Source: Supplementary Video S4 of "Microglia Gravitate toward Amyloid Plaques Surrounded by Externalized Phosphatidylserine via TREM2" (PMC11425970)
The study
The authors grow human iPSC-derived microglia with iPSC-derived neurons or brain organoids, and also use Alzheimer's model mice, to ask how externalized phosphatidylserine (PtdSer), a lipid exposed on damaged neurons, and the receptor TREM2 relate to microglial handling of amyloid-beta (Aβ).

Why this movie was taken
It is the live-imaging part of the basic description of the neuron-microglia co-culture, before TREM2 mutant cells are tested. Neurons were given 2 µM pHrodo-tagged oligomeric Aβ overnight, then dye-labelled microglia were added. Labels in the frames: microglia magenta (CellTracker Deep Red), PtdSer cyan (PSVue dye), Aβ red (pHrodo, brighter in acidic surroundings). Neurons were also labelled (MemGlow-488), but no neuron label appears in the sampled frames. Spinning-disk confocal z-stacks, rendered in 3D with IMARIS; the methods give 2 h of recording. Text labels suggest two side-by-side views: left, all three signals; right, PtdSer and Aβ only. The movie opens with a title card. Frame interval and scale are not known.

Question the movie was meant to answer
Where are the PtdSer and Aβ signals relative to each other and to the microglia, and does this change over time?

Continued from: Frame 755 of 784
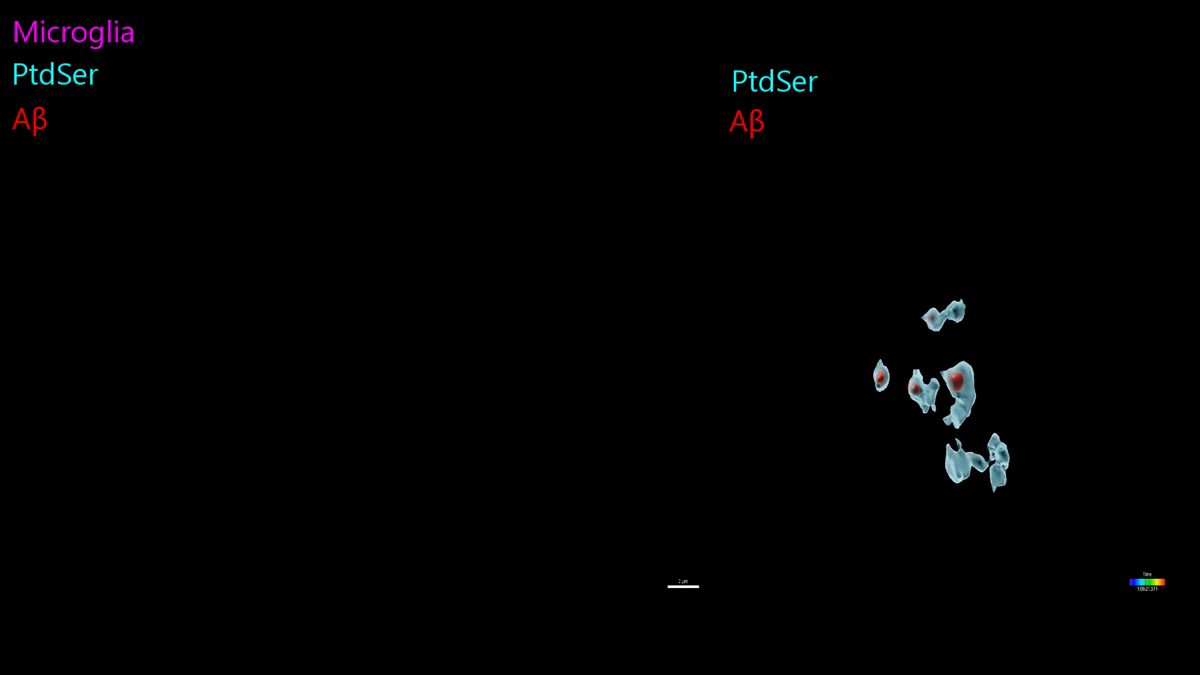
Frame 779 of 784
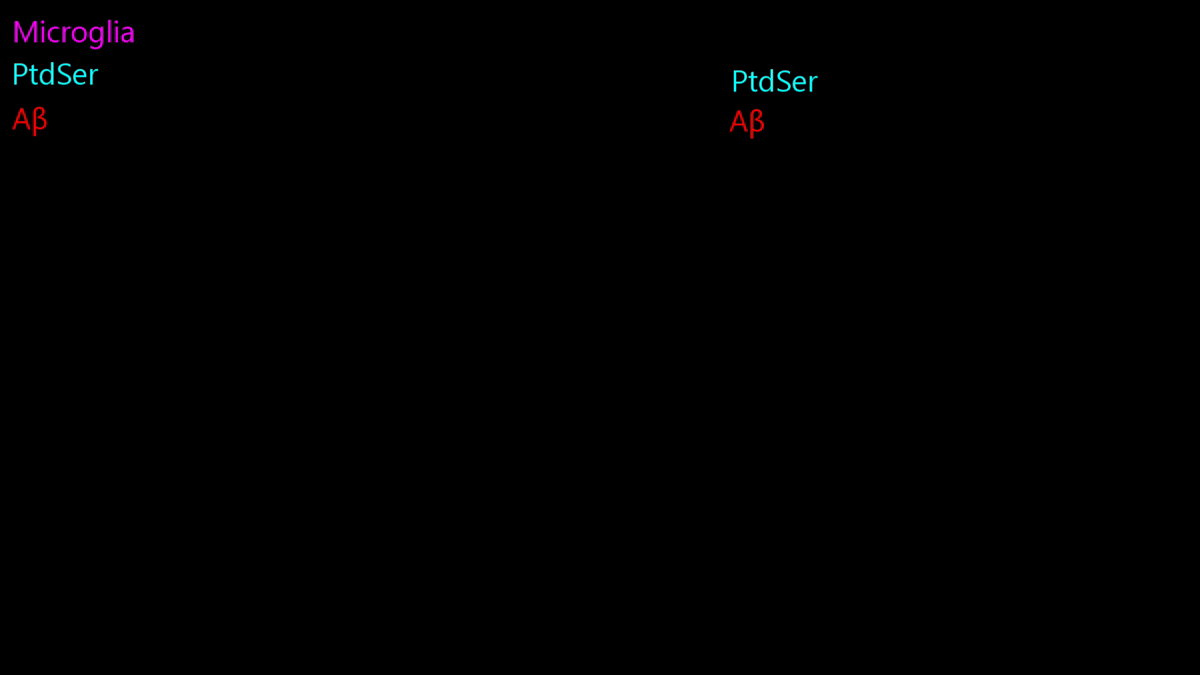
The PtdSer and Aβ signals have not been cleared by the microglial cell: the paired view has now run out as well, so their simultaneous disappearance marks the end of the rendered clip and adds no biology. The last observed state remains Aβ held in separate PtdSer-bearing bodies, with Aβ-negative PtdSer near the tapered end.

One question set at the start stays open. Visible Aβ stayed in or against PtdSer-bearing bodies within the microglial outline, while PtdSer at the margin or outside lacked it. That could mean the two cargoes came together inside the cell. However, pHrodo is dim at neutral pH, so Aβ already bound to exposed PtdSer outside could have gone undetected, and shared entry followed by acidification would look the same. In the companion recordings with TREM2-mutant and control microglia, Aβ is displayed outside labelled microglia as well, sometimes beside PtdSer, so this assay can reveal some outside Aβ, perhaps in acidic neuronal compartments; none appeared around this cell. A pH-insensitive Aβ label, with the neuronal membrane shown, would help separate these routes.

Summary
Neurons under stress can expose PtdSer, which microglia recognise before engulfing the marked membrane and acidifying it. pHrodo-Aβ brightens in such acidic compartments. This movie shows one rounded microglial cell, some 20 µm long, over about 66 min by the on-screen clock; the time bar is less than half way along, so the recording probably continued. At 0 min, PtdSer bodies already lay within its outline without visible Aβ. At about 11 min, Aβ appeared in the largest body. It fell below detection there at about 18 min as it appeared in a smaller body, first seen at 7 min, and by about 22 min it was visible in three. A fourth became Aβ-positive by about 29 min. The Aβ cores then stayed separate while the PtdSer around them grew lobes, bridges and tails; the shoulder body's core faded at the end. PtdSer sheets came and went at two sites on the cell margin without visible Aβ. The bodies are probably phagolysosomes, filled before or out of view of the recording.

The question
The movie answers this partly. Visible Aβ lay in or against PtdSer-bearing bodies within the microglial outline, whereas PtdSer at the margin or away from the cell lacked it (frames 443 and 533). This changed over time: PtdSer came first (frame 185), Aβ appeared in one body (frame 293), then in three (frame 383) and four (frame 443). An internal position is likely but not shown: the microglial surface veils the cargo at some time points and not at others, and all the PtdSer switches together, marginal sheets included, so the veil is a poor guide to depth. Cargo moved with the cell, but drift contributes. Entry from outside was never seen, so the "engulfed together" caption goes beyond the images. Neutral Aβ outside could be invisible, although companion recordings do show some Aβ outside microglia. Neurons are not shown, and TREM2 was not tested.

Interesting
1. Aβ became visible after PtdSer in all four bodies, with lags of about 7–22 min. Delayed acidification, or later fusion with Aβ-loaded endosomes, could explain this. I am moderately sure of the order, but unsure of the cause: displayed PtdSer area rose about tenfold over the first 29 min, so rendering thresholds or dye labelling matter. A pH-insensitive Aβ label beside pHrodo, with and without bafilomycin, would separate the routes.

2. PtdSer bridges and Aβ-free tails formed and withdrew while the Aβ cores stayed apart (frames 443, 533, 665 and 737). Phagosomes could dock briefly and recycle membrane through tubules, as in phagosome resolution elsewhere (PMC12273632), while retaining Aβ. My confidence is low to moderate, since focus and surface rendering alter outlines. Faster raw imaging with LAMP1 and Rab7 reporters could test it.

3. Marginal PtdSer recurred at fixed sites. The tapered-end sheet vanished once and returned within minutes (frames 503 and 533), and the flank sheet reappeared within about 1 µm of its old place after some 26 min (frames 443 and 665). The microglial cell might expose its own PtdSer reversibly, or hold neuronal membrane without engulfing it. My confidence in the recurrence is moderate, in the cause low. Distinct membrane labels on each cell type would help most; microglia lacking the scramblase TMEM16F could also be tried, but they phagocytose poorly (PMC4921873), so both explanations might be affected.

